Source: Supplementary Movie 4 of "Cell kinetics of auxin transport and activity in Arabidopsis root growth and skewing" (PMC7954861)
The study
The authors switch on synthesis of the plant hormone auxin in chosen cell types of Arabidopsis roots, track single nuclei in 3D over time, and study auxin movement, root growth and skewing (deviation of the growth direction from the direction of gravity).

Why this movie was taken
It is a long-term check, separate from the nuclear tracking, of how the root meristem moves. Two wild-type (Col-0) roots are shown side by side in greyscale without a fluorescent marker: mock-treated (left) and treated with 1 µM NAA, a synthetic auxin (right). Cells were killed with a UV laser to serve as landmarks; these ablated cells are the black spots. Roots were filmed on a vertically placed confocal microscope with a script that follows the growing tip, and images were registered afterwards, so overall downward growth is largely removed from view. Methods give 10 to 12 min between images; the printed clock runs from 0.0 to 19.8 h. Stated scale bar 25 µm.

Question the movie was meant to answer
How do the marked sites and the root meristem move over about 20 h, and how do the mock and NAA-treated roots compare?

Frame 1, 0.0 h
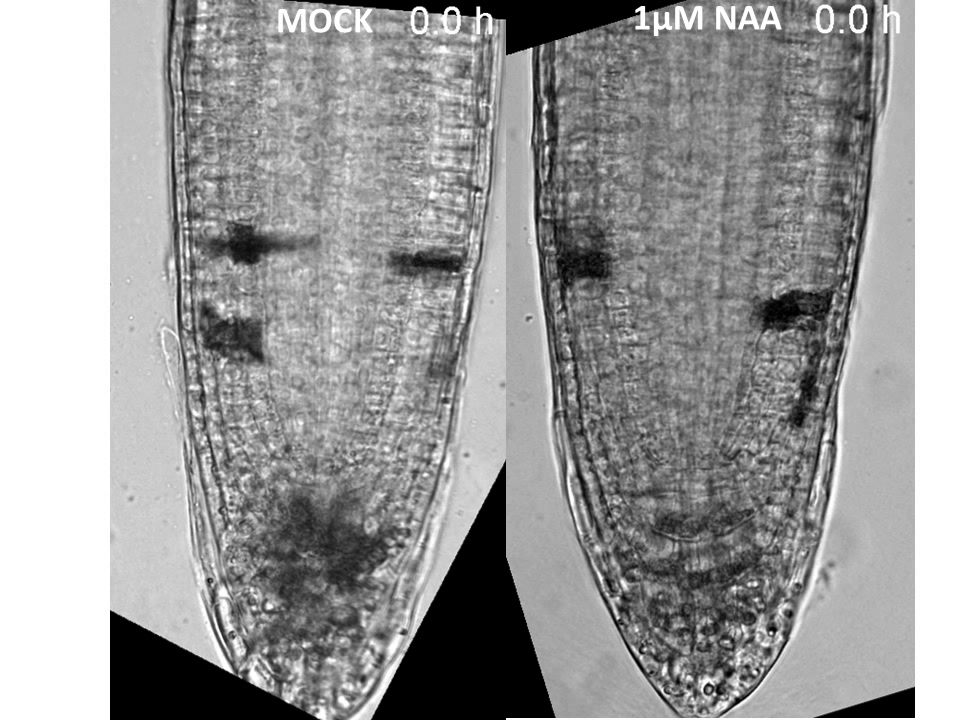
These are two living Arabidopsis root tips, each a small cell factory. Around a rarely dividing quiescent centre, stem cells feed the central stele, the sheathing ground tissue and epidermis, and the root cap (columella below, lateral root cap along the flanks). Cells are glued wall to wall, so as they divide and expand they push the tip forward, and older cells fall progressively farther behind it toward the elongation zone. From other work, auxin arrives through the stele, concentrates near the quiescent centre and columella, and returns shootward through the lateral root cap and epidermis; excess auxin inhibits elongation. NAA enters cells readily without uptake carriers, so it should raise auxin broadly.

Laser-killed cells can neither grow nor divide, so their distance from the tip reports how much living tissue between them expands, and sideways shifts could reveal twisting. At the start, both roots have intact, tapered tips and orderly files of short meristematic cells. Dead cells mark the outer tissues on both flanks, at unequal heights, with a thin streak nearer the tip in the NAA root. The dark mass in the mock columella and the curved bands in the treated one are ambiguous: ablated cells, or probably partly dense, starch-filled cap cells. No treatment effect can be judged yet.

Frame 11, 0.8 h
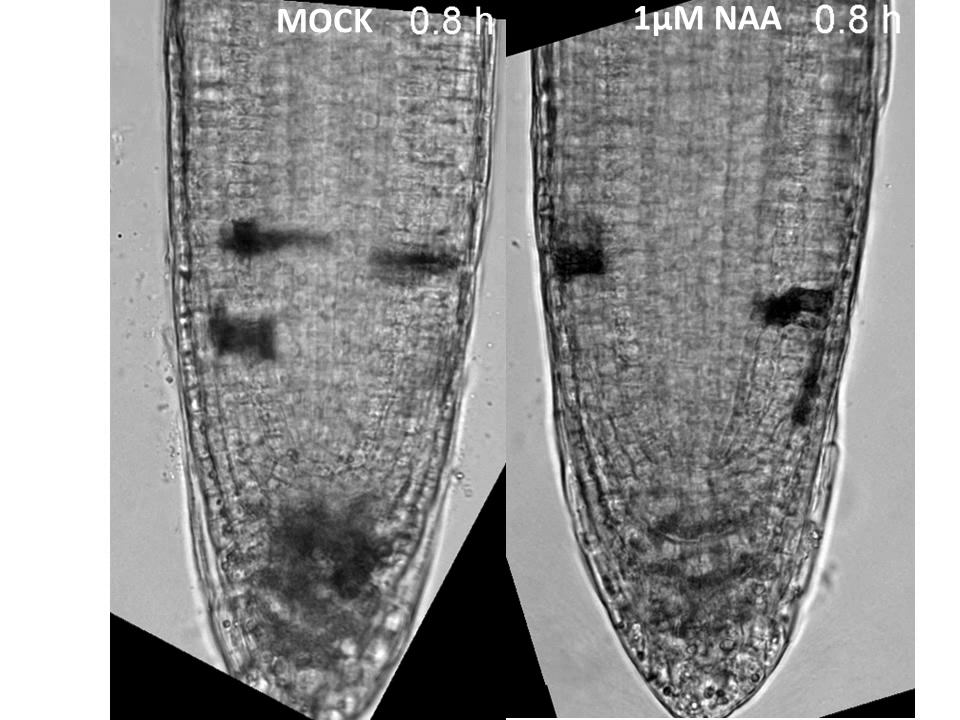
In the mock root, living cells between the two dead sites on one flank are probably expanding lengthwise: the gap between those sites widens slightly but steadily, and the upper one slips shootward. This fits slow meristematic growth, in which wall loosening and turgor lengthen cells between divisions. The change is small and the dead cells' outlines blur, so I would not put a rate on it yet.

Dead sites on opposite flanks of the mock root also shift inward toward the stele, and the far one softens. Rotation of the tip about its long axis could do this, carrying one flank toward the viewer and the other away, as expected of twisting growth; a change of focal depth could contribute.

In the NAA root, the dead sites hold nearly the same spacing and lateral position. Auxin may already be slowing expansion, since inhibition can begin within minutes in other root studies, but one root over 0.8 h cannot establish that. Both tips remain intact and tapered.

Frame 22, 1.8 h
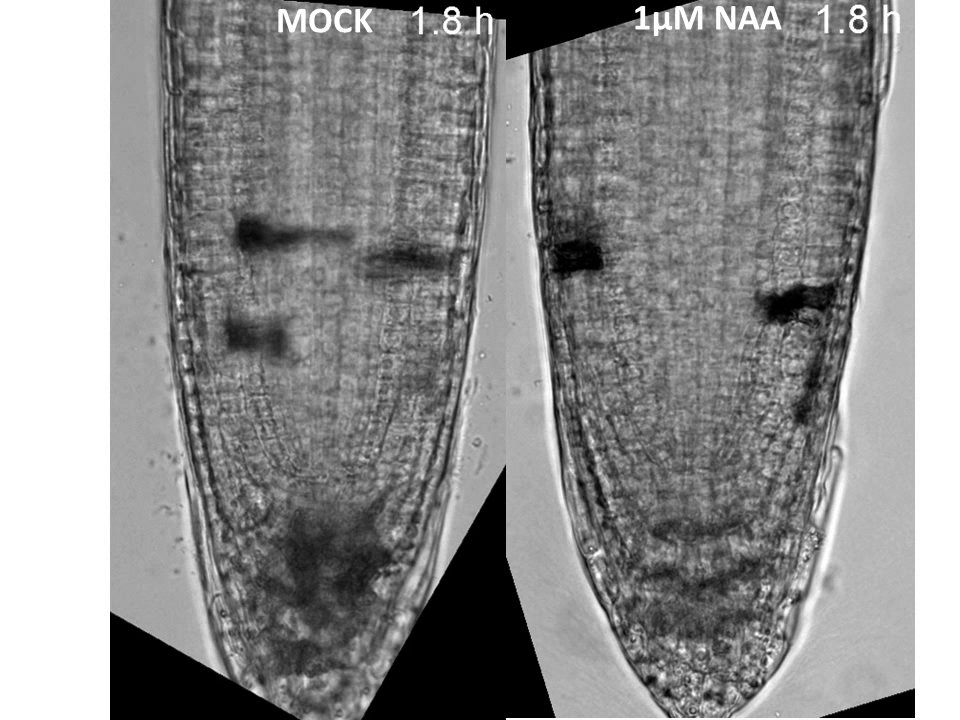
The mock tip keeps doing two things at once: elongating slowly and, probably, turning about its long axis. Both dead sites on one flank drift steadily toward the midline while the root's outline barely moves, and the inner end of the opposite site creeps the other way. That is what rotation predicts if the two flanks' marks lie on opposite faces, and the gradual course argues against random jitter. Focus has also changed, however, because the cell files around the stem-cell niche are now sharper, so I would not call it proven. The gap between the paired dead sites grows by about 5% in this hour, consistent with slow meristematic expansion.

The NAA root is growing but more slowly: both dead sites slip a little shootward, and the tissue between them and the columella lengthens about 2.5% per hour, against about 4% in mock. These sites show almost no sideways drift. An outermost lateral root cap cell beside its tip lifts its shootward end off the flank, mostly after 1.2 h, so its cap is already loosening. The dark bands in its cap now resolve as stacked tiers, favouring starch-filled columella over ablated cells.

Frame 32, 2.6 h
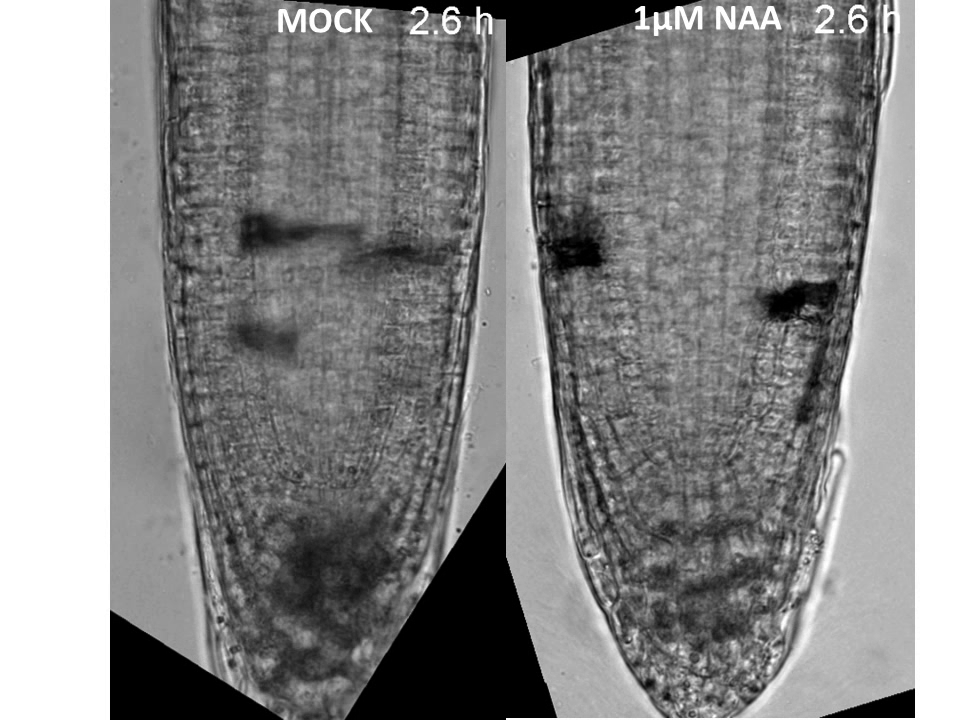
The mock root most likely keeps turning about its long axis while its meristem lengthens. The dead sites on opposite flanks creep further toward each other, and the inner ends of the two upper ones now overlap across the stele at slightly different heights. The lower site and the outer end of the opposite one also fade, while the arc of cells around the stem-cell niche stays well resolved. If the focus is still near the root's median plane, the dead cells themselves are leaving that plane for opposite faces, which strengthens rotation over simple refocusing.

Living cells between the paired sites have lengthened a little more, about 3% in 0.8 h: the upper one moves shootward while the lower holds its height.

In the NAA root, both main dead sites slip slightly shootward by similar amounts, and the tissue between them and the columella lengthens by about 2%. Neither site drifts toward the midline. Its meristem is therefore expanding slowly, at the same pace as in the previous hour, without obvious twist so far. Its tiered columella remains intact, so any auxin effect is on growth rather than columella organization at this stage.

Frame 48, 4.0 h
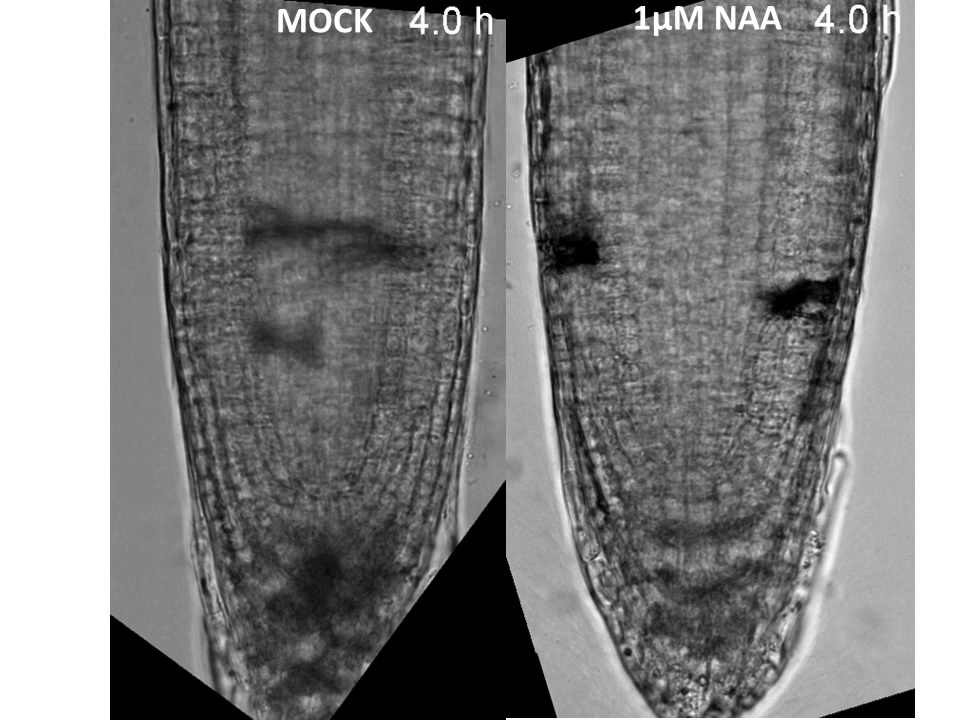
The mock root probably goes on turning about its long axis while its meristem keeps lengthening slowly. The lower dead site drifts steadily further toward the midline, while the opposite site's outer end retreats inward and its inner end runs into the upper site, so the two form one blurred band across the stele. The flank outlines hardly move, so the whole root is not simply sliding sideways. The dead cells keep softening even as the living lateral root cap files sharpen; a small focus change probably adds to this, because the stem-cell arc also softens.

The gap between the paired sites widens by about 5% over 1.4 h, so expansion in this zone continues at roughly 3 to 4% per hour.

In the NAA root, expansion now slows: both main dead sites nearly hold their height and flank position, and the same tissue that was lengthening by more than 2% per hour now lengthens by about 1%. Mock slows a little too, but far less. Because the NAA tissue was expanding faster a few hours ago, its position near the tip alone does not explain the slowdown, which fits auxin inhibition. There is no clear rotation. Its thin streak blurs, perhaps through focus, and the tiered columella persists.

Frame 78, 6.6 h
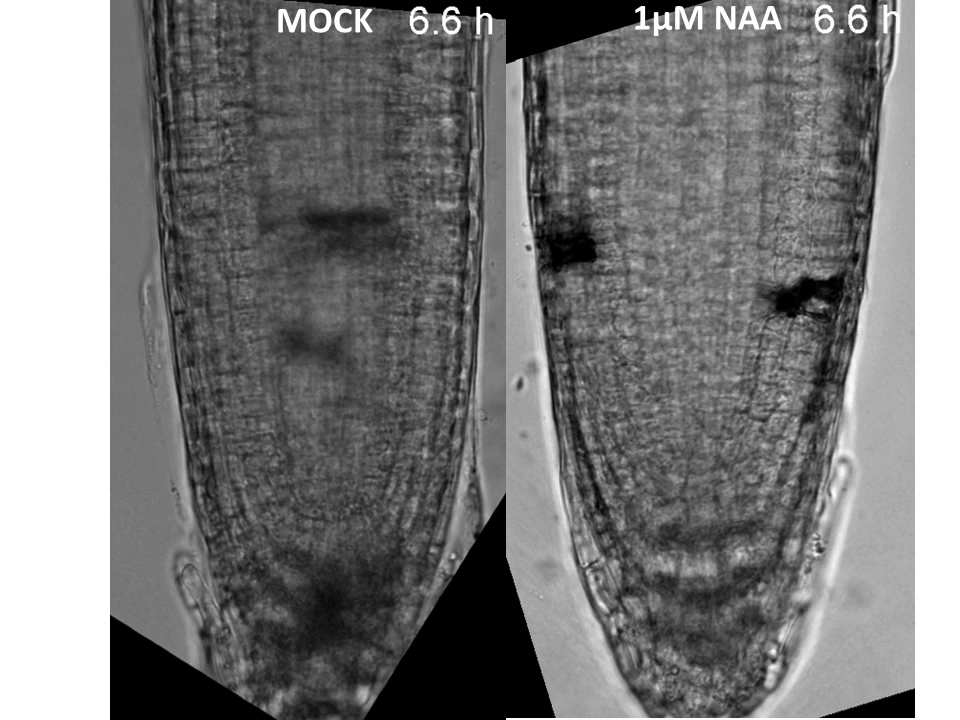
The mock meristem keeps lengthening while probably still turning. The upper dead site moves shootward relative to the lower one, their gap growing about 13%, and the stem-cell arc falls farther tipward of both, so living cells throughout this stretch are expanding. Meanwhile both flanks' marks keep converging on the midline, and the upper two now lie almost stacked across the stele, as expected if they sit on opposite faces of a rotating root.

The mock cap is also renewing its surface: an elongated outer lateral root cap cell lifts away near the tip and bows outward, and a thin sheath stands off higher up the same flank. In Arabidopsis generally, the outermost root cap layer is released while new cap cells are produced, so cap size stays stable (PMC7154840).

In the NAA root, the dead sites stay at their flanks and recede only marginally from the columella: the tissue between lengthens by about 2%, against about 12% between the upper dead site and the columella in mock. The contrast is now clearer and fits auxin-restrained expansion, though it remains one root each.

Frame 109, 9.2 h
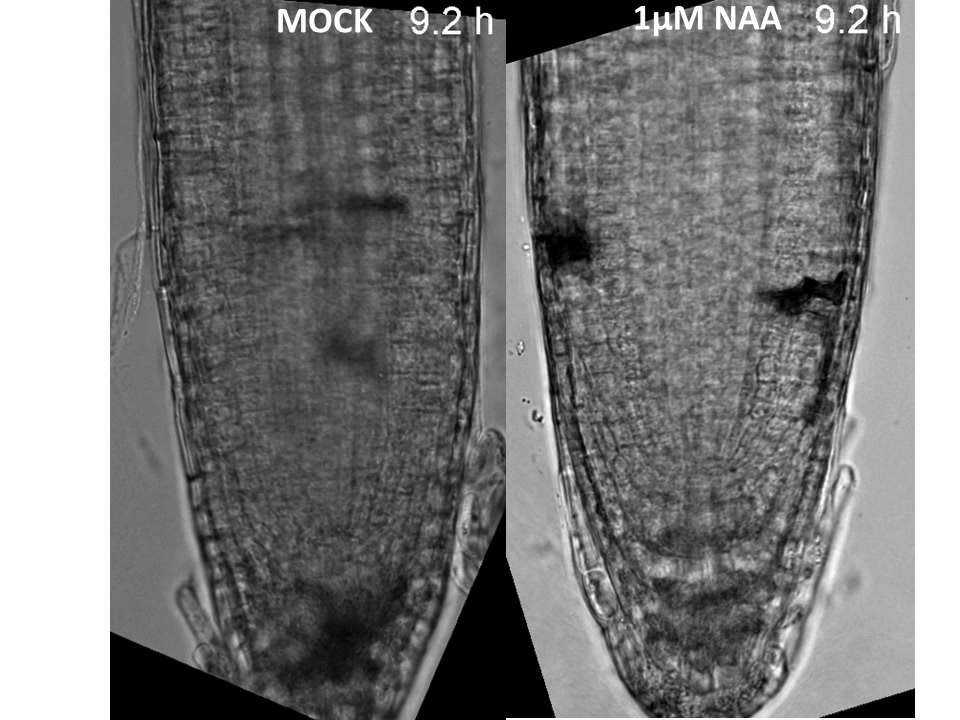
The mock tip is almost certainly rotating about its long axis as it lengthens. The paired dead sites have moved across the midline, while the fainter opposite site has separated from the upper one and drifted the other way. Sliding or tilting would carry all the marks together, and refocusing would not make them trade sides, so the simplest reading is that they sit on near and far faces of a turning root. The drift is slow at first and faster after about 8.4 h. From other work, torsion can arise when cell files elongate helically; this movie cannot show that cause.

Living cells between the paired sites keep expanding, widening their gap noticeably. Mock cap shedding reaches the second flank, where swollen, elongated cells peel outward.

In the NAA root, the dead sites remain at their flanks with little change in mutual spacing, while the columella lies slightly farther tipward. Growth is therefore probably slow rather than stopped, without obvious twist. A rounded outer cap cell now stands out, so auxin has not clearly prevented cap loosening.

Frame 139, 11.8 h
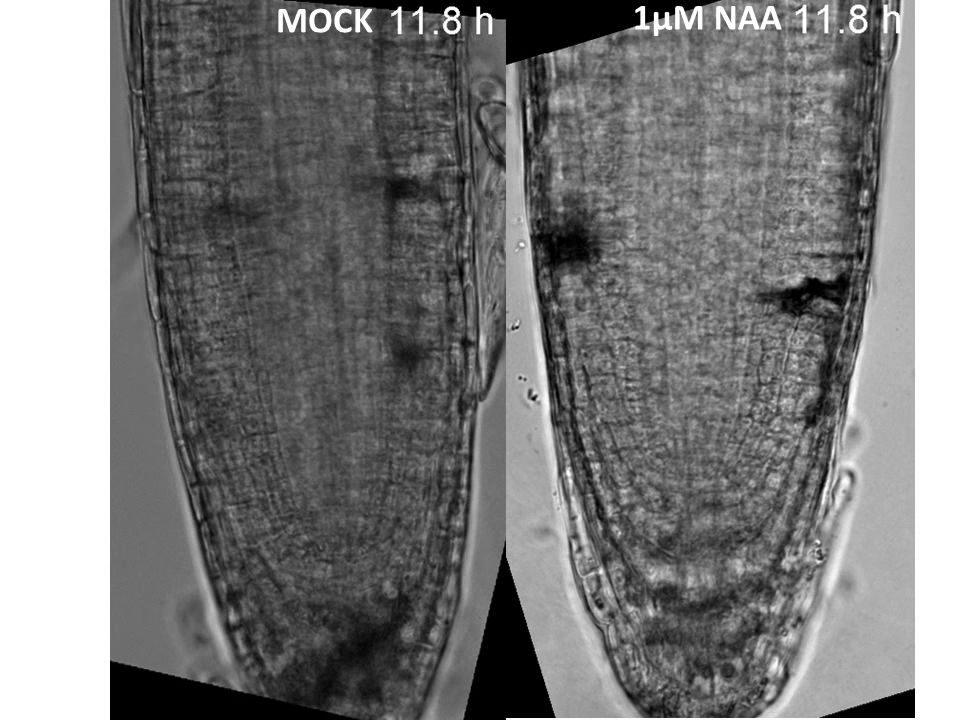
The mock tip has now carried its landmarks toward the flanks opposite those where they began, so it has probably rotated close to half a turn about its long axis. The paired dead sites drift steadily away from the midline while the opposite mark travels the other way. The paired sites also become compact and sharper again, as expected if the dead cells are returning from near and far faces toward the median plane. This supports rotation over sliding, though neither its handedness nor its cause can be read here. Living cells between the paired sites keep lengthening: the upper site recedes shootward while the lower holds its height.

Loosened mock cap cells on one flank fall back by about three-quarters of a root width between 9.2 and 10.4 h, probably because they lose adhesion as the root advances. Their lower end then stops just tipward of the lower paired site and rides along with the root, while the free upper end unfolds shootward along the flank. The sheet is therefore probably still attached there.

In the NAA root, the dead sites barely move in height or sideways, and an outer cap cell stays beside the tip. Expansion remains very slow, without obvious twist, while the tiered columella persists.

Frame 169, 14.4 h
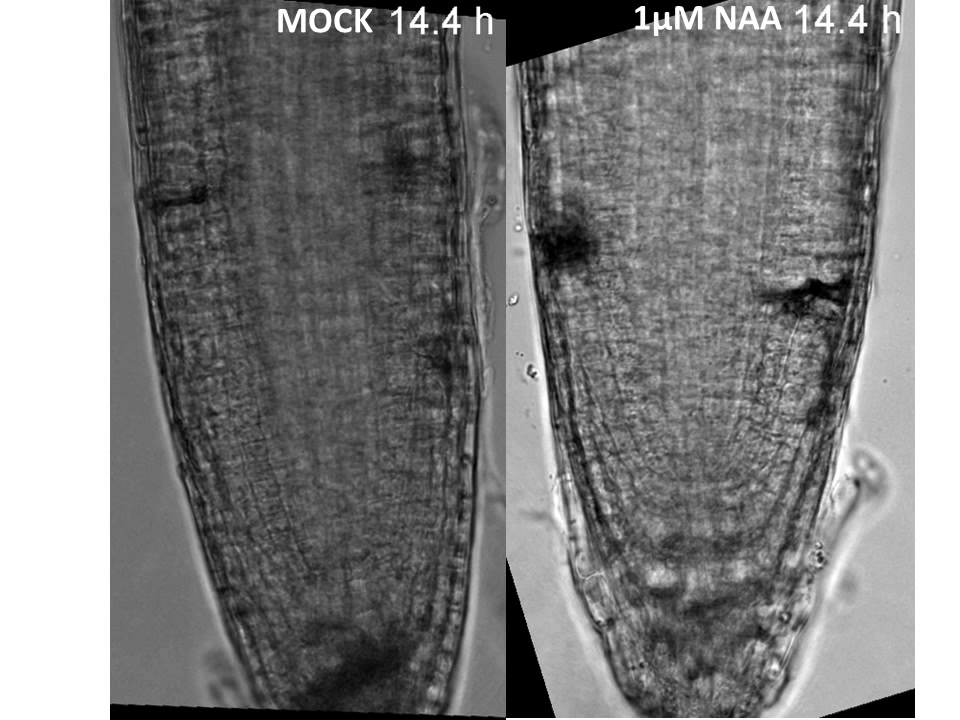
The mock tip has probably completed about half a turn, because its landmarks have now traded flanks. The single opposite site travels outward and, from about 13 h, sharpens into a thin transverse streak of dead tissue in the outer files of the flank facing its starting side. The lower paired site reaches the other flank. The upper one briefly extends to that flank near 12.6 to 13 h, then fades, so it has probably passed the median plane slightly ahead of its partner. Refocusing alone would not easily sharpen one mark while blurring another.

Living cells between the paired sites keep lengthening, widening the gap by roughly a sixth. That is 5 to 6% per hour, much the same relative rate as at the start, so the larger absolute gain comes mainly from there being more tissue to expand rather than from a clear acceleration.

In the NAA root, the dead sites stay essentially fixed, so expansion and twist remain minimal. Its cap still sheds: an elongated outer cell swings away from the flank, mostly after 13.4 h. Auxin therefore probably restrains growth here, without blocking cap turnover.

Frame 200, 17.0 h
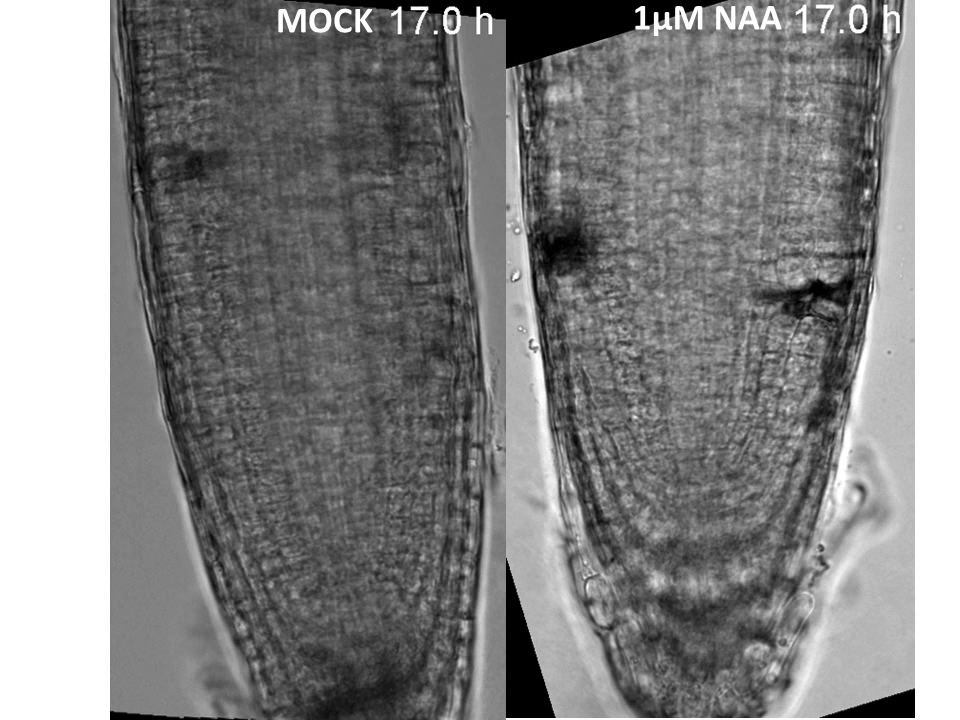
The mock tip probably keeps rotating in the same sense, now past half a turn. The single dead site, sharpest at its new flank until about 15.2 h, then fades at its outer end while its inner end darkens and creeps toward the stele. The lower paired site is also most distinct near 15 h and has almost dissolved by 17 h. Landmarks crossing the median plane at the flanks and then leaving it should behave this way, though fading alone could come from refocusing.

Living mock cells keep expanding: the single site recedes steadily shootward, and the upper paired site, though faint, also recedes, widening its gap to the lower one. The loosened cap sheet blurs in place on the mock flank and is gone by about 15.6 h without sliding shootward first, so it has probably been carried out of the focal plane as the root turns rather than been left behind.

In the NAA root, both dead sites keep nearly the same height and flank, so expansion and twist remain minimal. Its outer cap cells, however, swell and round up beside the columella, clearly from about 15.6 h, probably as a further cap layer loosens. Cap turnover thus continues while meristem elongation is restrained.

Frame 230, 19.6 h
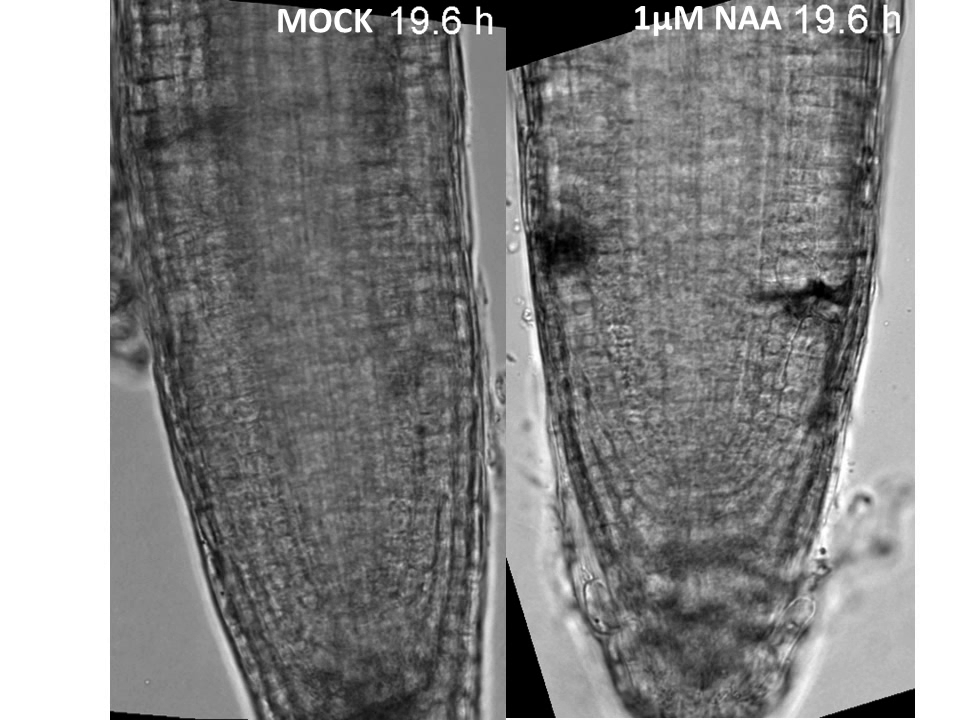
The mock root is still advancing, and shed tissue beside it now makes that visible. A clump of loose, elongated cells, probably newly detached root cap, appears beside the tip and falls far behind along the flank, mostly after 18.2 h. If the medium holds it still, the tip advances by nearly a root width per hour, a plausible rate for Arabidopsis. Most of that push must come from cells elongating above this field, because the meristem between the landmarks expands far more slowly.

The mock tip probably keeps turning in the same sense. The single dead site loses its outer end while its inner end softens and creeps toward the stele, and the faint lower paired site drifts inward from the opposite flank.

In the NAA root, the dead sites keep their height and flank. Small particles beside it slip shootward by only about a thirtieth of a root width per hour, so its whole advance, not just meristem expansion, is probably strongly restrained. Its rounded cap cells stay in place, and its blurred shed cells creep tipward rather than falling back, probably because they are still attached to the tip.

